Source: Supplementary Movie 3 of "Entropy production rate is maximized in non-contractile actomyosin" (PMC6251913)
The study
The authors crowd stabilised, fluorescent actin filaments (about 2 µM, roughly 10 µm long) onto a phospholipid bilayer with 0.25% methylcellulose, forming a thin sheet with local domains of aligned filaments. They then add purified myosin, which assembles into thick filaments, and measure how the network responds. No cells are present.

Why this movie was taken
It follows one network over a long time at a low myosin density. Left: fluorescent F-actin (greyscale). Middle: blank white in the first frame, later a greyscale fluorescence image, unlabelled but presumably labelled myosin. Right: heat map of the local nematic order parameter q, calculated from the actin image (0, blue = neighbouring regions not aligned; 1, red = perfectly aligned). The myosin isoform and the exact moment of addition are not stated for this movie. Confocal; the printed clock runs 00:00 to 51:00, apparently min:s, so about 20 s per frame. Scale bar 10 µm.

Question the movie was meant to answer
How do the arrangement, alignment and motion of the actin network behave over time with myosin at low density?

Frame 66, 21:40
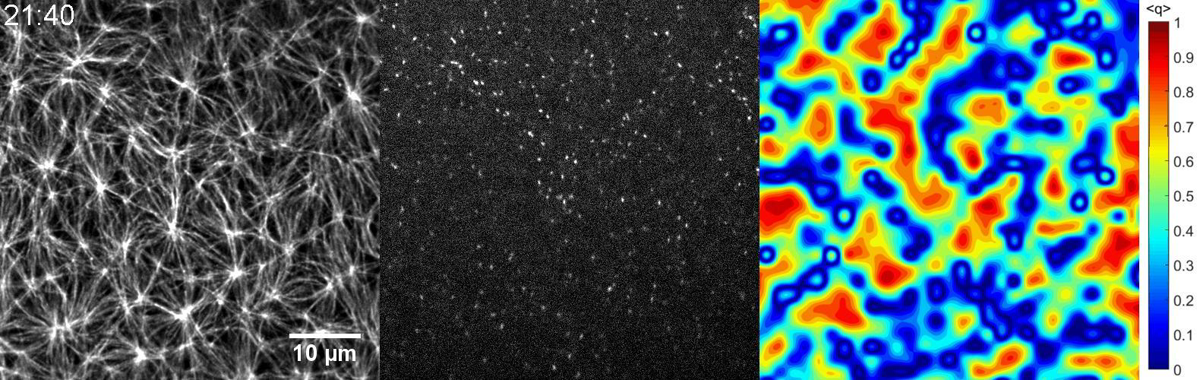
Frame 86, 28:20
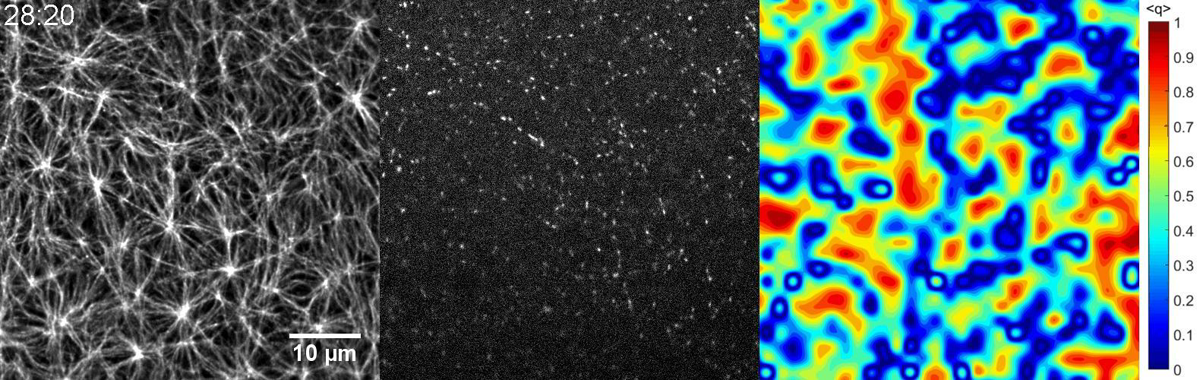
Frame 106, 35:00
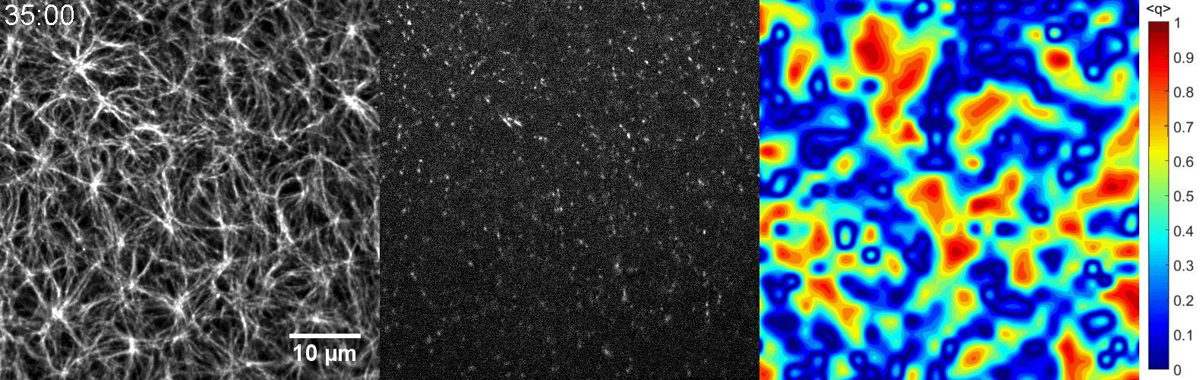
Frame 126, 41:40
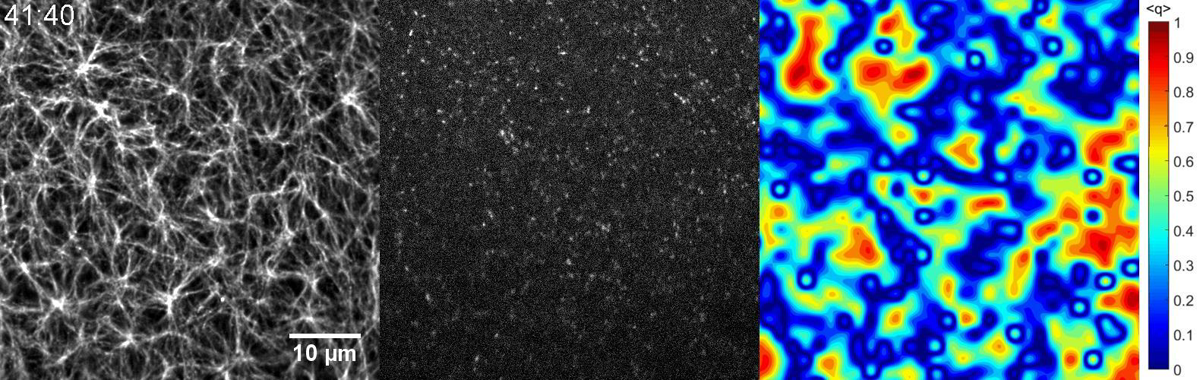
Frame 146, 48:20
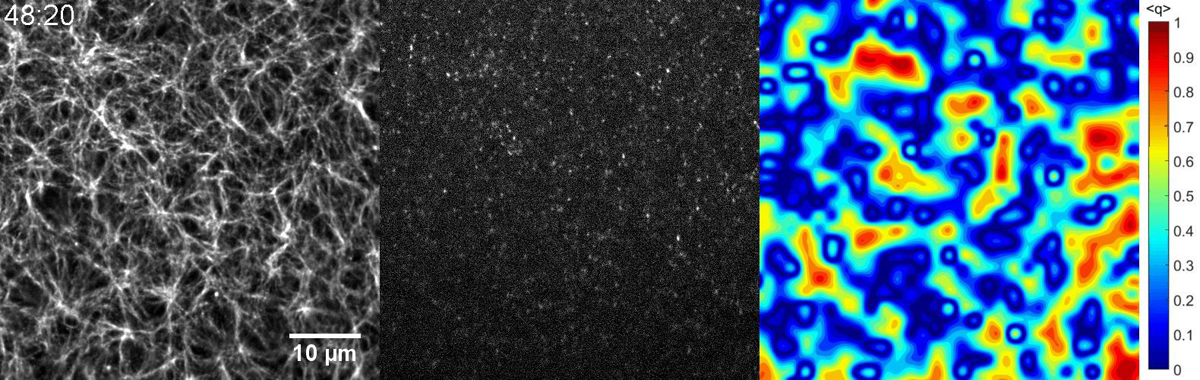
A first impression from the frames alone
Asters are unpicked and order is lost where motors might be expected to focus them. Seen: radial asters give way to curved bundles and crossing strands. Dense spots remain about as numerous but move and lose radial form, and mean q falls from about 0.4 (until about 28:00) to about 0.31. The upper half declines before the lower, while surviving asters draw together only slowly. Inference: sparse motors may buckle and slide filaments unevenly, giving disorder and slight compaction without collapse. The top-to-bottom difference acts as a weak internal dose comparison. Passive relaxation of the crowded sheet is not excluded.

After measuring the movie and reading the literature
Actin stars break up slowly under sparse motors
In one thin sheet of actin filaments sparsely coated with myosin motors, star-shaped clusters lost their places and then their form over 51 minutes without being pulled together; the paper already reports the basic loss of order, and a second sparse-motor sheet kept most of its stars.

What could not be tested comes first. No motor-free or myosin-inhibited sheet was filmed for 51 minutes, the motor gradient occurs in one field, and severing could not be measured. Cause and mechanism are therefore inferred.

Crowding alone packs this sheet with star-like clusters. Over the movie these are lost. Order decoded from the map falls by 21%, and a separate measure from the actin image also falls. Dimming, noise and blur do not reproduce it. Stars lose their places first: by frame 106 few original spots remain, close to chance. Radial form goes later. Strongly radial spots still number 34 at frame 122, against 36 at the start, and 25 at the end.

The upper half, richer in motors, begins losing order earlier by both measures, and its spots leave earlier at three of six frames tested. Other results speak against motor dose. Radial form does not go first at the top. The middle third loses its pattern fastest early on. Late filament speed is slightly higher at the bottom, and local motor density stops predicting order loss once position and starting order are removed. The paper's own lowest order does not depend on motor concentration. The internal dose comparison is thus weak.

The claim that surviving stars draw together fails: flow shows almost no convergence, in a test that recovers a synthetic contraction.

The best explanation is close to the authors': sparse non-muscle myosin moves filaments in misaligned directions, giving disorder without contraction. Motion rises about tenfold as motors accumulate, and the published motor-free sheet is flat for 1000 s. That is shorter than this movie, so slow relaxation or light damage remains possible. Order also keeps falling while motor spots decline.

Of two stable sheets measured, one lost its stars. The other, with smooth muscle myosin, kept 55% of its spots and nearly all its order over 22 minutes. In the one contractile movie, order falls before contraction.

The legend of this movie already reports restructuring and falling order without flow, and Fig. 2 plots such behaviour. What remains is modest and rests on one field: stars outlast a delay of about 20 minutes, and order is still falling at 51 minutes, although the text calls the state quickly established. Searches of the open collection found no closer report, but the most relevant earlier paper could not be opened.

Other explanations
(1) Passive relaxation, about 8%. For: the published control covers 1000 s, not 3060 s. Against: that control is flat; here the sheet is nearly still for 13 min and then speeds up. (2) Light damage or severing, about 12%, possibly contributing. For: late onset, decline continuing while puncta fall, more small dense spots. Against: actin intensity nearly flat after frame 60 (79.1 to 77.6), which does not rule out severing. (3) Falling ATP, about 3%. Against: in a related system ATP loss brings contraction and asters. (4) Artefact as main cause, about 2%: degradation tests negative, change plain by eye. (5) For the top-bottom difference alone: tilt, focus or starting architecture rather than motor dose, at least even odds. Puncta density tracks tensor-order loss across 25 tiles (rho -0.47, p 0.018) but not the q map as firmly (rho -0.39, p 0.052), and both vanish after removing row and starting order (+0.16, p 0.43; +0.04, p 0.87).

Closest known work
PMC6251913 (source, opened) is nearest: same movie and main result, order loss without contraction; left over are aster loss, the delay and the lack of a plateau in this one field. PMC5007339 (passages opened): same assay and group, critical density 0.56 per um2 for contraction, myosin density varying across a chamber; no aster loss in passages read. PMC7175421 (passages opened): membrane-bound actin with skeletal myosin remodels, then contracts into asters as ATP falls; opposite direction. PMC9669029 and PMC6171965 (openings of abstracts only): motors in Arp2/3 or formin networks; a model in which asters form and disassemble. PMC3529094 (Murrell and Gardel 2012) could not be opened.

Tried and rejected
Aster coalescence: not supported. Motors focusing at aster cores: weak and fading. Local dose effect: lost after position control; radial form and pattern loss do not follow puncta. Order loss from dimming, noise or blur: rejected. The 15:00 jump as trigger: later loss is gradual; a contribution is not wholly excluded. Late flow may be underestimated, since frames decorrelate between 20 s steps.

